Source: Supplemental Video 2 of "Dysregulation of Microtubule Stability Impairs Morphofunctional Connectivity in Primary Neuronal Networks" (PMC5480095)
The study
The authors grow hippocampal neurons from E18 C57Bl6 mouse embryos as dense networks in 96-well plates. They alter microtubule stability with drugs or by overexpressing the microtubule-associated protein Tau, then measure neurite and synapse density, calcium activity and microtubule dynamics.

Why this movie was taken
It belongs to the live imaging of microtubule dynamics. Neurons were sparsely labelled (about 25%) by a lentivirus, added at 5 days in vitro, encoding EB3-RFP, a fluorescent fusion of a protein located at microtubule plus ends; imaging in this experiment was at 10 days in vitro. Left panel: neuron given DMSO (control). Right panel: a different neuron given nocodazole, a microtubule-depolymerizing drug (1 µM, 4 h). The greyscale signal is EB3-RFP. Spinning disk confocal, 60X water objective, 37°C, one frame every 2 s for 1 min (31 frames; the printed clock runs from 00:00:00 to 00:01:00). Scale bar 10 µm.

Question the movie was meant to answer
How is EB3-RFP distributed in each neuron, and does its signal move over one minute, with and without nocodazole?

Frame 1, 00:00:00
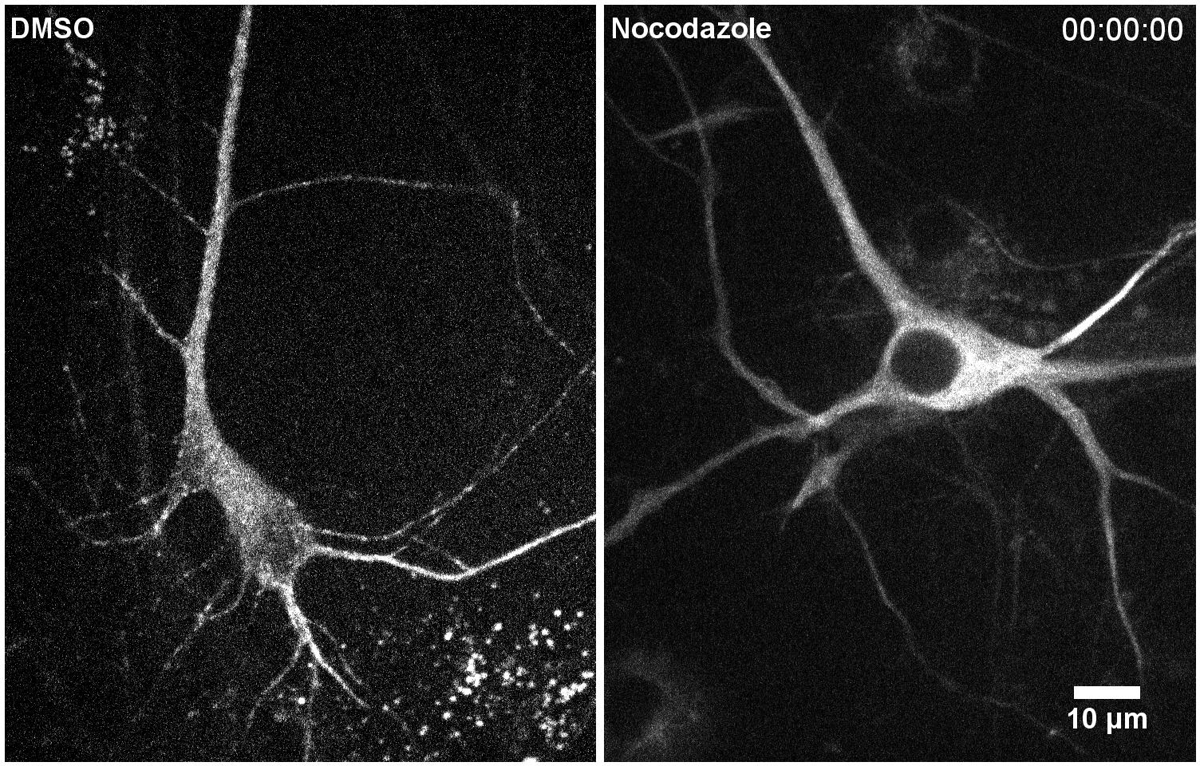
Each hippocampal neuron supports its dendrites and axon with microtubules, whose plus ends grow by adding GTP-tubulin. EB3 binds the newly added stretch and lets go as that lattice ages, so a growing end normally carries a short comet of EB3-RFP that advances with the tip, while unbound EB3-RFP fills the cytoplasm. In other work, comets in neurons move at roughly 0.1–0.3 µm/s, fast enough to follow at 2 s intervals. Nocodazole binds tubulin and suppresses polymerisation, so the movie asks whether tip binding and movement survive 4 h of drug.

The control neuron carries EB3-RFP through its soma, thick main dendrite and thinner neurites, with a grainy texture and beaded stretches in the fine processes. Some grains may be comets, but noise looks similar and one frame cannot show movement. The round, clustered spots outside its arbor are probably debris or vesicles in other cells.

The treated neuron still has its branched arbor, so the drug has not collapsed it. Its EB3-RFP is smooth and excluded from the nucleus, as expected if most is unbound. One thin process is brightest close to the soma, possibly the axon initial segment, where EB3 is known to accumulate along the microtubule lattice.

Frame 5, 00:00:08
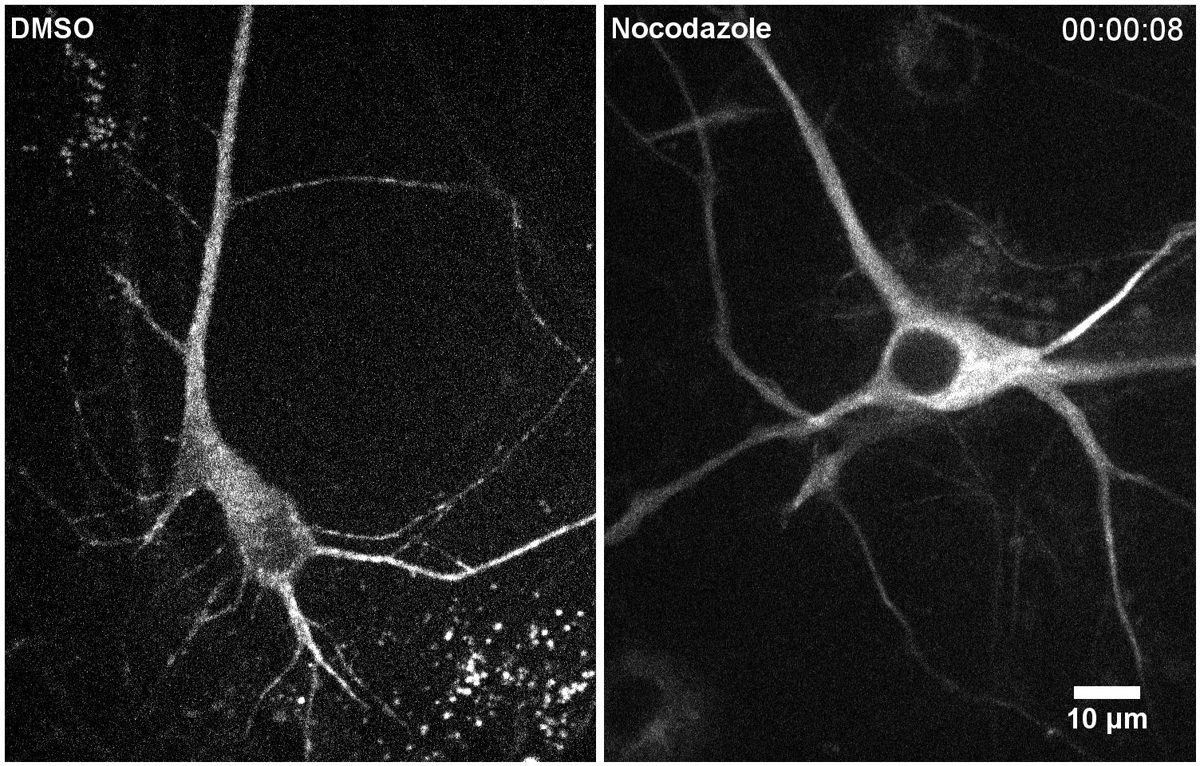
The control neuron's microtubules are growing in most of its processes. In the thin neurite that curves away from the soma, a short EB3-RFP spot advances in successive frames, away from the soma, covering about 2 µm in 8 s (roughly 0.25 µm/s). Other spots along the same neurite and along the fine branch looping off the thick dendrite shift the same way, spaced several micrometres apart. Steady progress at this speed fits comets, with EB3 binding fresh lattice at the tip and releasing behind it, so many of the grains noted earlier are real growing ends. Fainter streaks also run outward in the thick dendrite at about 0.2 µm/s. Outward travel means these plus ends point distally, as in axons; in dendrites, other work finds that the dynamic microtubules are mostly oriented this way too (PMC5746200). In the soma, crowding and noise hide any tracks. The round spots outside the arbor stay put, supporting debris or vesicles.

The nocodazole-treated neuron shows no travelling spots, and its EB3-RFP stays smooth, with the bright proximal process unchanged. This fits suppressed plus-end growth, though bright unbound EB3-RFP could mask weak comets.

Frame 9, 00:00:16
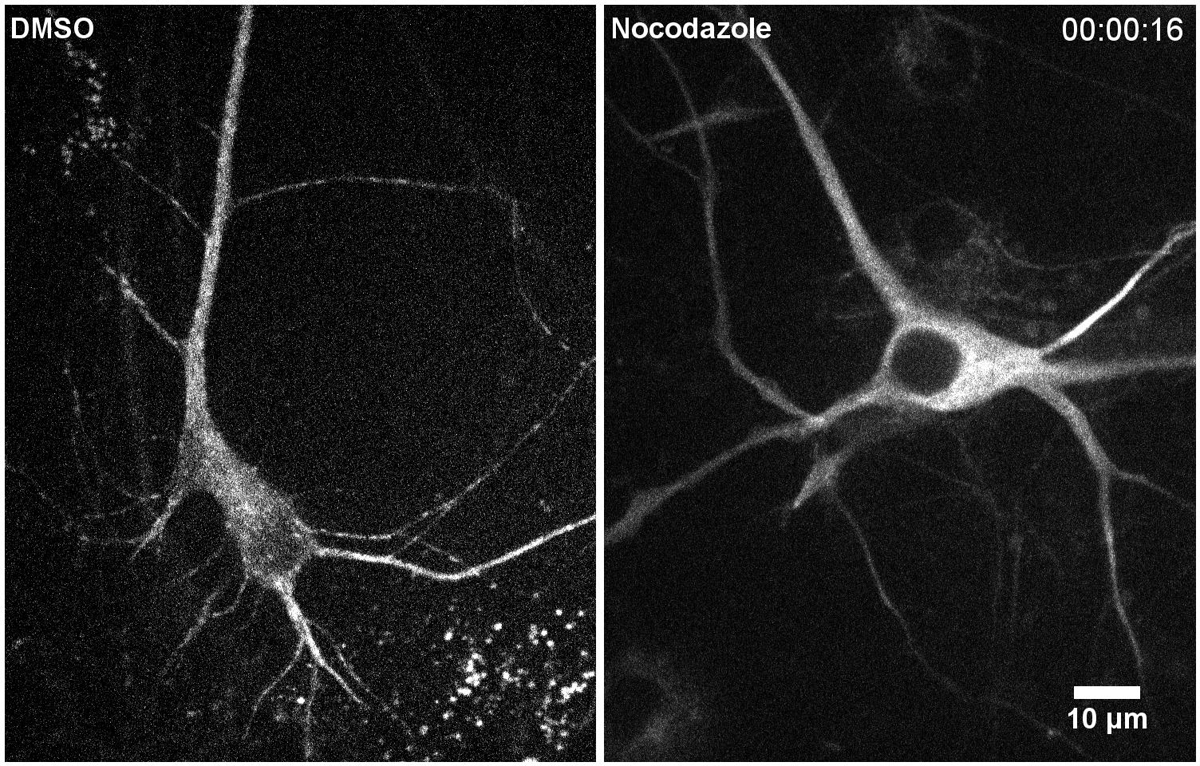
The control neuron's plus ends keep adding tubulin, and the same comets can be followed onward. In the curving neurite, the leading comet covers another 2.5 µm or so, and several behind it keep pace, so these ends have grown for 16 s without a long pause. In the fine branch looping off the thick dendrite, EB3-RFP spots move 1–2 µm farther from that dendrite. Because the comets are spaced out and all heading distally, each fine process probably holds several microtubules growing at once, out of step but with the same orientation. Individual spots flicker in brightness between frames, which noise alone can do, so dimming in one frame does not mean that growth stopped. The soma shows brighter grains around the nucleus, possibly growing ends, but none can be tracked.

The nocodazole-treated neuron again shows smooth EB3-RFP with no travelling spots, now over 16 s. Its bright proximal process stays fixed, so EB3 there is either held on persisting lattice or unbound in a thicker volume. A short process below the soma changes outline slightly, probably through focus or actin-driven motion.

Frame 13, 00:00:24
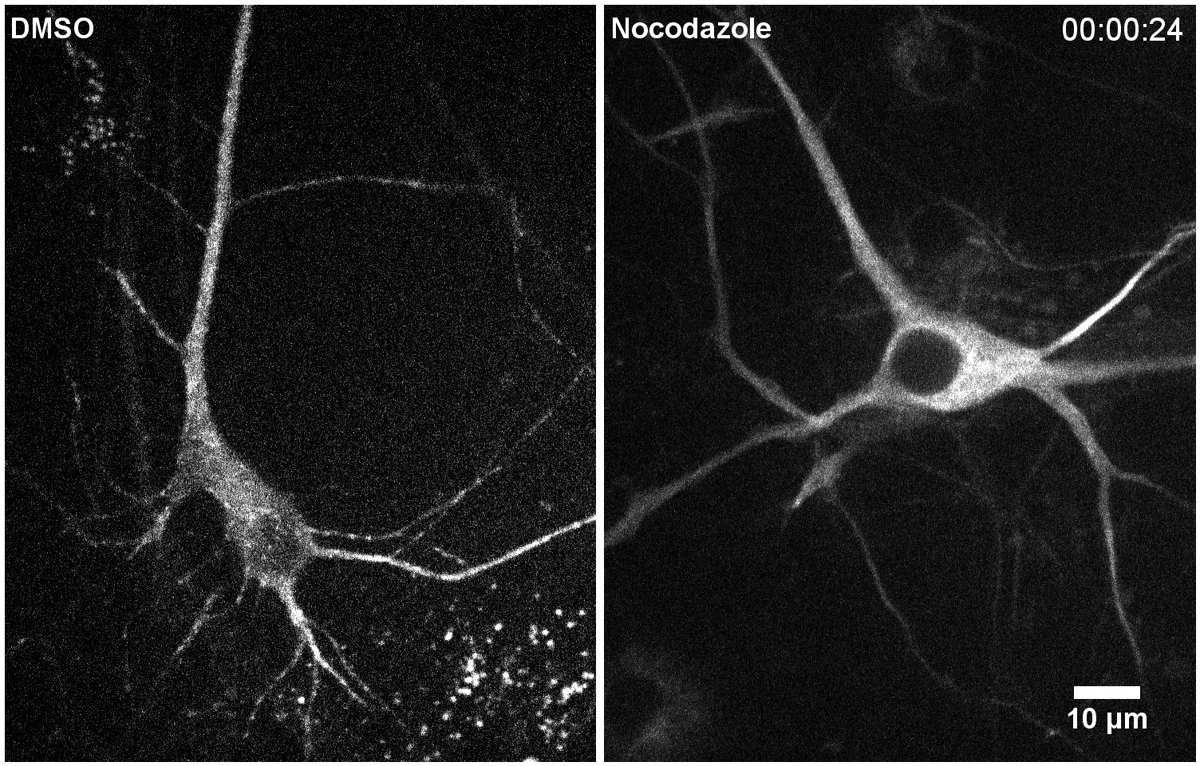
The control neuron keeps extending microtubules outward. In the far part of the fine branch looping off the thick dendrite, a short EB3-RFP streak advances by roughly 2 µm in 8 s, in the same direction as before. In the curving neurite, the leading comet also gains about 2.5 µm, and those behind it follow at similar speeds, so this is sustained elongation at 0.2–0.3 µm/s. Shared direction and speed in two separate processes rule out chance noise, and point to several microtubules in each, all with distal plus ends, each building and losing its own EB3-binding cap. In the short link that joins the bright process leaving the soma to a neighbouring fine neurite, one spot drifts away from the bright process. The grains around the nucleus change from frame to frame without a clear track.

The nocodazole-treated neuron does not visibly change. After 24 s without a travelling spot, a brief pause in growth becomes a less likely explanation than sustained suppression. Comets as strong relative to their surroundings as the control's should be visible along its unsaturated processes, so only weaker ones could remain hidden there. Its intact arbor suggests that drug-resistant microtubules remain.

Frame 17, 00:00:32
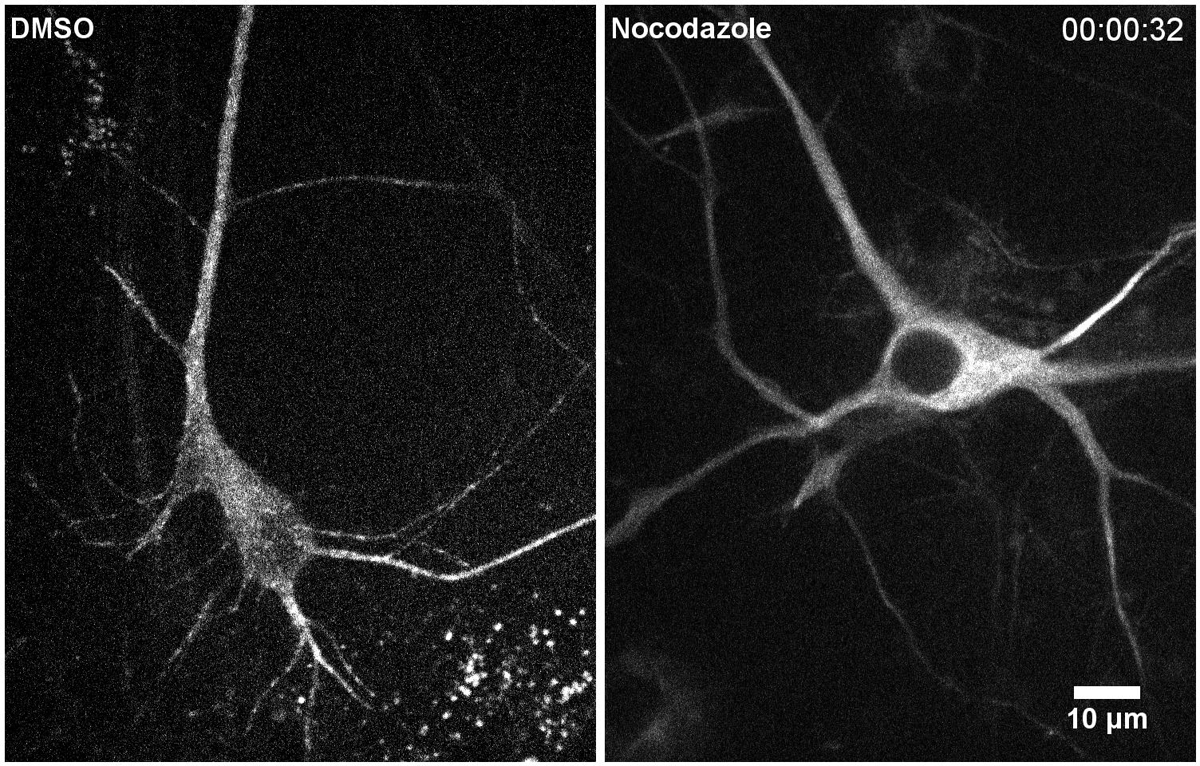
The control neuron is growing microtubules in its dendritic side branches too. In the short branch on the opposite side of the main dendrite from the looping branch, a bright EB3-RFP streak runs toward the tip, about 1–1.5 µm in 8 s, and enters the thin end segment. At 0.1–0.2 µm/s it is slower than comets in the longer neurites, as might happen when a plus end nears the tip and has less room to grow. Slight bending of the branch could add to the shift, but other streaks in the branch move outward as well.

In the curving neurite, the leading comet advances another 2.5 µm, and the looping branch's comets keep the same pace. In the short link beside the bright process, one spot moves toward the bright process while another moves away from it. The two plus ends there therefore face opposite ways, either in a mixed-polarity bundle, as in many dendrites, or in two overlapping processes.

The nocodazole-treated neuron is unchanged: its EB3-RFP stays smooth and its bright proximal process is fixed, so any suppression of growth shows no sign of lifting by 32 s.

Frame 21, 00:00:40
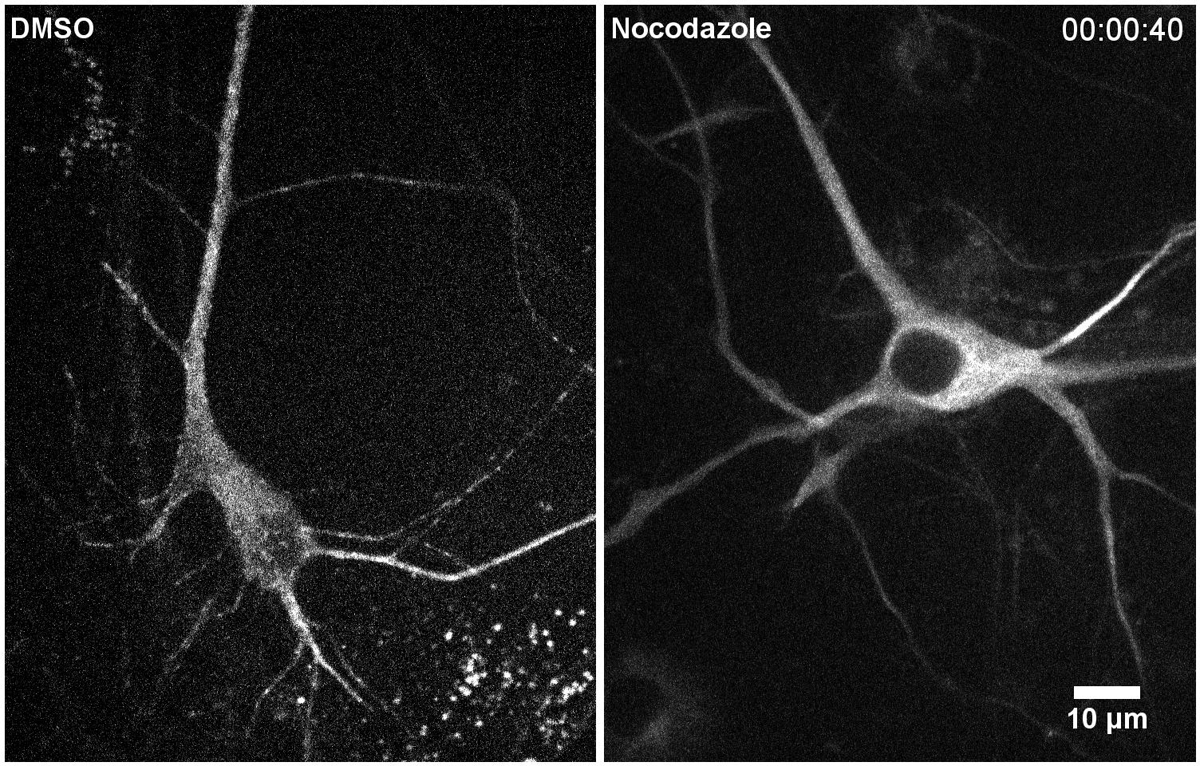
The control neuron is still building microtubules along several processes. In the curving neurite, the leading comet advances 1–2 µm outward over 8 s, slowing as it goes. Others behind it keep moving, which suggests that this one tip is decelerating rather than the whole neurite. The looping branch's comets hold about 0.25 µm/s. Where this neurite crosses the looping branch, a bright spot barely moves; overlapping signal from two processes, or a stalled end, could produce that. In the side branch I discussed at 32 s, the EB3-RFP at the tip edges outward by about another micrometre along the thin end segment while dimming, consistent with a slowly growing plus end reaching the tip. Opposed movement continues in the short link beside the bright process.

The nocodazole-treated neuron shows no travelling EB3-RFP after 40 s, and its bright proximal process persists. A neighbouring cell's nucleus becomes clearer, suggesting slight focus drift, so fine processes shifting in brightness need not mean microtubule change.

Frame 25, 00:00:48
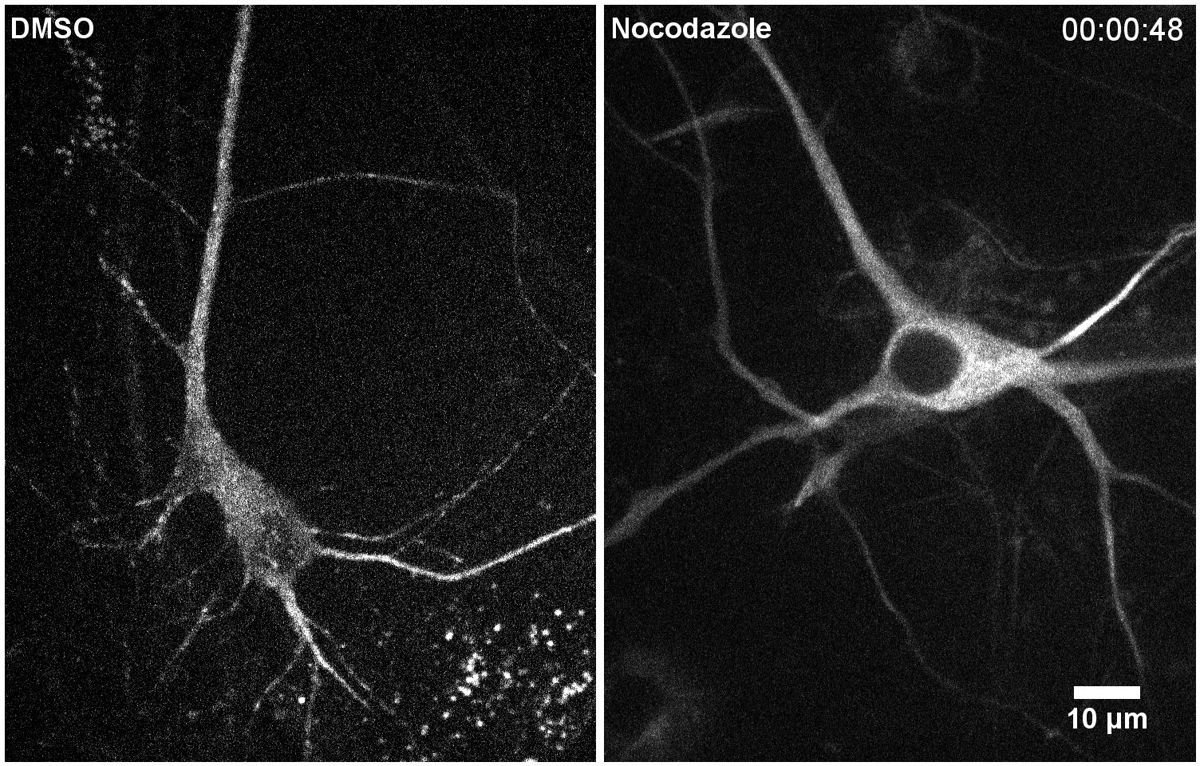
The control neuron keeps its microtubules growing, but one tip now pauses. In the curving neurite, short of its crossing with the looping branch, the comet that had led the outward movement stays within about 0.5 µm from roughly 40 to 48 s. It keeps its EB3-RFP until about 46 s, then dims. A tip that slows but retains EB3 has probably not shrunk yet, since shrinkage should strip off the EB3-binding cap. Comets behind it still advance about 2 µm in the same 8 s, so the pause belongs to that microtubule. The side branch opposite the looping branch has its brightest bead set back from the tip, but the dimmer spot ahead of it still edges outward, supporting the growing end I suggested there at 32 s. Grains around the nucleus give no direction.

The control's bright process leaving the soma keeps its overall brightness, but outward streaks pass through it at about 0.15 µm/s, so growing ends travel within it over a steadier EB3-RFP background. The treated neuron's bright process shows no such traffic, although it is close to display saturation.

The treated neuron remains smooth and without travelling spots through 48 s, consistent with sustained suppression of plus-end growth.

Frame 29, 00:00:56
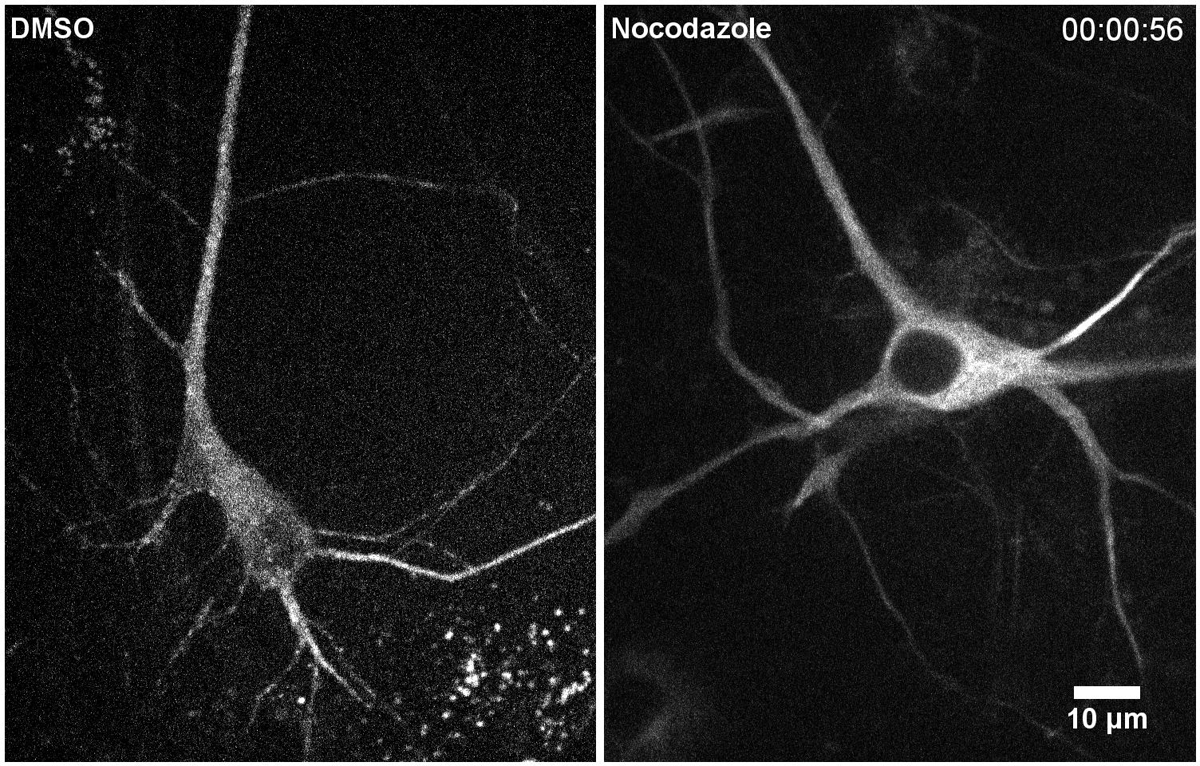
The control neuron still has growing plus ends in both fine and thick processes. In the outer part of the curving neurite, an EB3-RFP streak moves outward from the place where the comet had paused, at about 0.2–0.3 µm/s. The simplest reading is that the same tip resumed growth, though a second microtubule growing past it would look alike. Nearer the soma, comets in this neurite advance a further 2 µm, and the looping branch carries its own on at about 0.2 µm/s. In the side branch, the faint spot near the tip moves a little farther along the thin end segment. Beads in several fine processes look softer than at the start, but their movement continues, so the softening is better explained by photobleaching than by a cell-wide pause in growth. The bright process leaving the soma keeps its overall EB3-RFP, with outward streaks still passing through it.

The nocodazole-treated neuron does not visibly change: its EB3-RFP remains smooth, without travelling spots, through 56 s. Its arbor also stays intact, so lasting structural support can coexist with little detectable plus-end growth.

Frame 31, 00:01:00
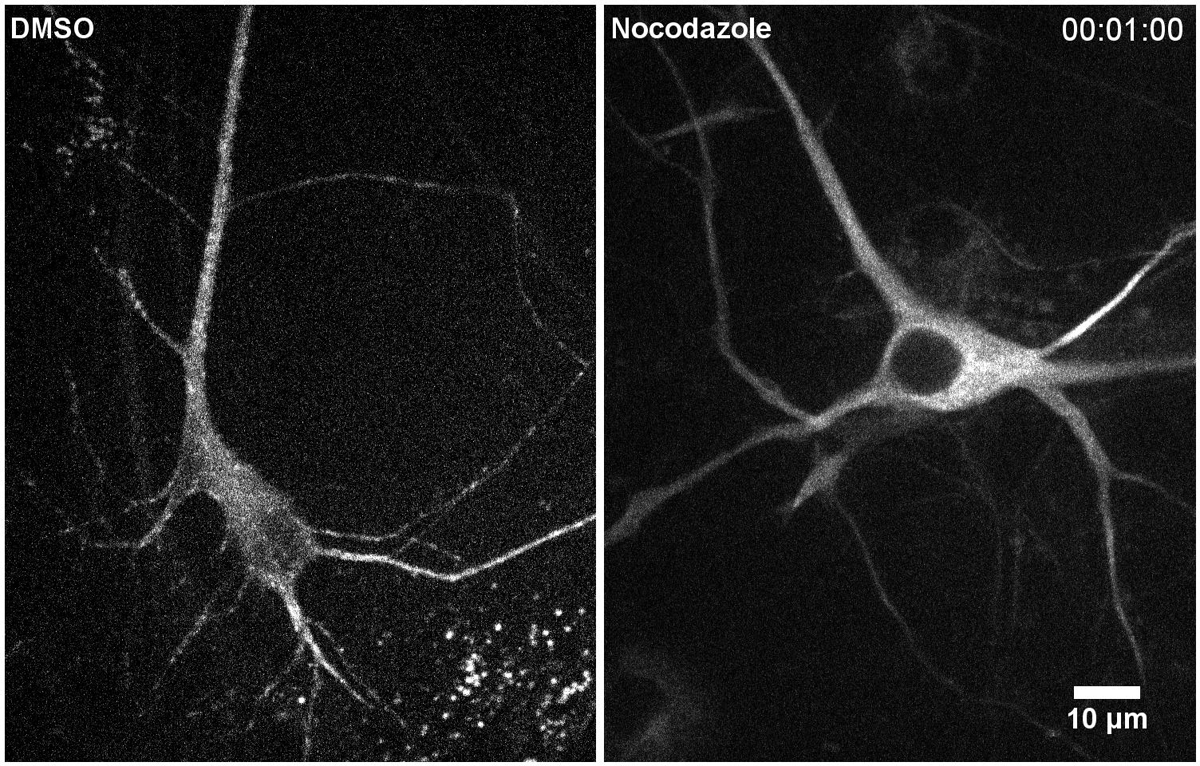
The control neuron ends the minute with its microtubules still growing. In these last 4 s, a streak in the outer curving neurite and comets in the looping branch each move about 1 µm farther out. Some comets can be followed for the whole minute, covering about 13 µm at roughly 0.2 µm/s, so individual plus ends here grew for at least 60 s without losing their EB3 site. Growth is overwhelmingly outward in the long neurites and the thick dendrite, with clear opposed movement only in the short link beside the bright process.

The nocodazole-treated neuron is unchanged, so over the whole minute its EB3-RFP stays smooth, with no travelling spots. The likeliest reason is that drug-bound tubulin adds too slowly to maintain the tip sites EB3 recognises, leaving EB3 mostly unbound. Resistant microtubules probably help support the arbor: in other hippocampal neurons, acetylated microtubules survived 4 µM nocodazole for 2.5 h while tyrosinated ones were lost (PMC5746200). Comets with the control's relative contrast should have shown in the unsaturated processes, but much weaker ones, or comets in the bright soma, cannot be ruled out, and there is one neuron per condition.

